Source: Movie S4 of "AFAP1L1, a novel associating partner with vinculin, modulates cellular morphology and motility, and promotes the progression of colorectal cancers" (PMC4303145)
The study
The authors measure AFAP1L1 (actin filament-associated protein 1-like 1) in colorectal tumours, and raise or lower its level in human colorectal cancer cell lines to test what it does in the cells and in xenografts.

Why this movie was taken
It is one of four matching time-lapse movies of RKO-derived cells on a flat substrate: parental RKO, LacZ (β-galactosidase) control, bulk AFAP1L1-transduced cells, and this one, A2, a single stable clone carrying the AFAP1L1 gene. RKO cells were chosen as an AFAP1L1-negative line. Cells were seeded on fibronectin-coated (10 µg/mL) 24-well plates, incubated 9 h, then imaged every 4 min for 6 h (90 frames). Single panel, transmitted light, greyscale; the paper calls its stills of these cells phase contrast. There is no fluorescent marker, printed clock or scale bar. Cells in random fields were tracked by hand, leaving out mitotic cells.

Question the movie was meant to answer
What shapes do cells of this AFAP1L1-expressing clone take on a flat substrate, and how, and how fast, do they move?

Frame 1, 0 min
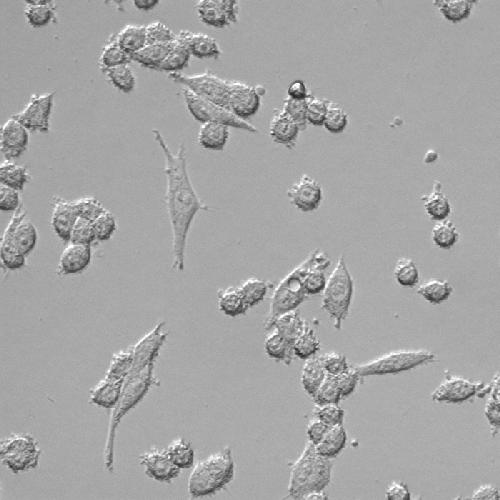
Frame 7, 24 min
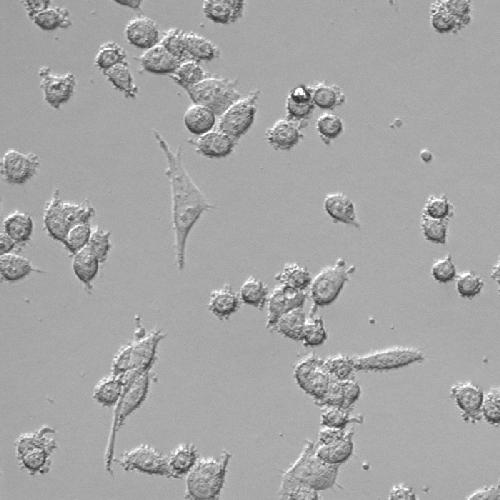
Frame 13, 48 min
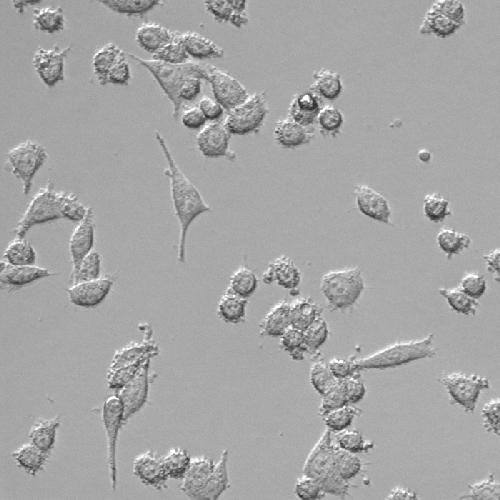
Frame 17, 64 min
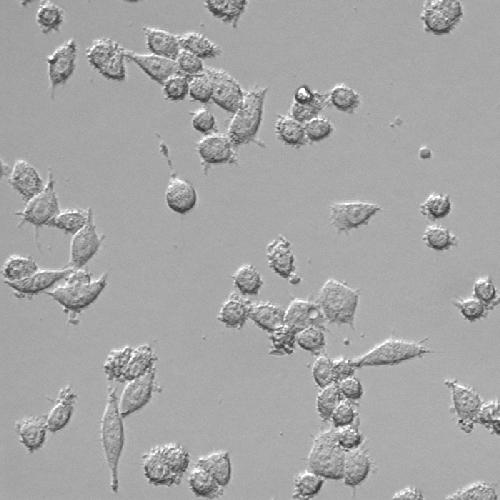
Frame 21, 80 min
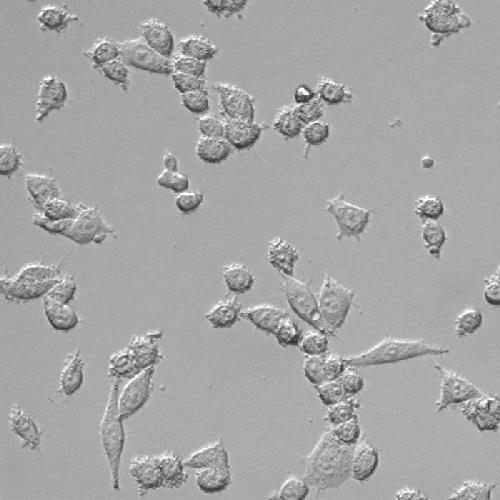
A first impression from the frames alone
Mitoses come mainly from well-spread or elongated cells, while persistently compact, blebbed cells seem not to divide, so shape may partly report cell-cycle stage. Most mothers that can be followed were among the flattest or longest cells before they became smooth spheres and divided. The lower-left spiky pile and the right-hand compact pair show no clear division in 6 h. Inference: either larger, later-cycle cells spread more, or spreading and adhesion permit cycle progression, leaving compact cells in G1 or arrest. The clone's mixture of shapes, and any rounder average shape linked to AFAP1L1, could then partly reflect cell-cycle composition. Excluding only mitotic cells from tracking would not remove this confounder.

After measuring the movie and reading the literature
Cells about to divide are the spread ones
In one movie of one cancer-cell clone, all 16 dividing cells whose past could be seen had been flat, stretched or smooth before rounding up, while daughters often stayed small and round, so shape may partly report how recently a cell was born.

First, what is missing. No movie carries a cell-cycle marker, shapes were scored by eye without blinding, and A2 is one field. Phase and cause are untested.

A2 mixes flat or spindle cells with small, round, blebbing ones. The question is whether the two differ in how close they are to dividing. The movie is clean. I read the whole field every 12 min and unclear events frame by frame. There are 17 mitotic spheres; 15 divide before the end. All 16 mothers with usable history were spread, elongated or smooth before rounding, about three of them only moderately. None rounded straight from the blebbing compact state. At frame 61, 8 of about 35 spread cells and 0 of about 33 compact cells later entered mitosis (p=0.003, or 0.009 without newborn cells).

The reader's two non-dividing examples are real but uninformative: four cells would show no division in six hours about a third of the time. Two mothers had been compact hours earlier, and some spread cells never divide, so shape is not a strict clock.

Daughters suggest why. After 7 of 12 A2 divisions both daughters were compact for about 40 min or more; after 3 they spread at once. Well-fitted compact bodies are about 22 px across, daughters 19-26 px and mitotic spheres 28-32 px, as expected if compact cells are about half the volume of late ones. I infer that many compact cells are early in interphase. Arrest of unspread cells remains possible.

I then tested daughters in the control movies. About 9 of 12 parental and LacZ divisions gave flattened daughters within about 50 min. The contrast with A2 is suggestive, not significant (p about 0.11), and control cells sit in colonies.

The reader's last step, that cell-cycle composition explains the AFAP1L1 effect, is not supported. Bulk AFAP1L1 cells grow like controls in vitro (Fig. 2B; A2 not plotted), yet over half are rounded, and siRNA flattens A2 cells (Fig. 3). The paper also describes weakened focal adhesions in AFAP1L1-expressing RKO cells.

The bulk movie agrees with two events only. The paper excludes mitotic cells and never sorts shape by cycle stage; Fig. 6 adds nothing here and Fig. S4 was unavailable. The nearest opened work shows N2A cells spreading through G1 and able to cycle without spreading (PMC3535415), and adhesion area rising from G1 to S but falling in G2 (PMC6122981). This is a new case of a known relation: a caution when counting 'rounded cells' in this clone.

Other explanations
1. Spreading or adhesion permits cycling and compact cells are arrested (about 0.15 as main cause). For: the same 0 of 33. Against: bulk growth unchanged with over half the cells rounded; M3 and M12 mothers were compact earlier; cycling N2A and CHO cells can progress without spreading (PMC3535415, opened). Not separable without a phase reporter. 2. Chance or unblinded scoring (about 0.07). Against: whole-field census, 16/16, p=0.003-0.009. 3. Only a short flattening just before mitosis. Fits M3 and M12; does not fit M2, M6, M7, M9, M10, spread or elongated well beforehand. 4. Missed mitoses in piles: smooth 29-px spheres are visible in clusters (M1, M17), so at most a few. 5. Compact cells are damaged or late to attach after seeding: possible for some, unnecessary for those born in the movie. 6. AFAP1L1 weakens focal adhesions in RKO (paper text on Fig. 4I) whatever the cell-cycle stage: compatible with the main reading and likely to add to it.

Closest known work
Nearest opened: PMC3535415 (passages). Same: N2A cells spread progressively through G1 after mitosis. Differs: synchronised N2A/CHO with actin drugs; shows cycling without spreading; no blebbing compact class. PMC6122981 (opened, passages): adhesion complex area rises G1 to S in HeLa and U2OS (same direction) but falls in G2 hours before mitosis, whereas these mothers look spread until shortly before rounding; it measures adhesions, not outline. PMC5716756 (opened, passages): rounded v elongated colorectal cancer cells linked to Sox2 and ROCK, not to cycle stage in the passages returned. PMC4303145: source, opened. Abstract only: PMC9406542 (adhesion and cycle review), PMC4807848 (blebs store surface of rounded cells). Memory only, a lead: blebbing, rounder G1 CHO cells in older electron microscopy. What is left as new: the same relation in unsynchronised AFAP1L1-expressing RKO cells, and the caution it gives for '% rounded cells'.

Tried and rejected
Template matching for spheres: 158 tracks, mostly ordinary round cells; not used for counts. Watershed segmentation: merges clusters; only a few isolated cells used. First circle fit: fits slid off cells, so its medians and p=0.0085 were dropped; in the bounded fit three spheres and several compact/daughter fits were also visibly off and left out by eye. Named non-dividers as evidence: P about 0.32. Parental and LacZ movies as negative control for the mother claim: unusable, too few compact cells. Daughter re-spreading v controls: right direction, not significant.

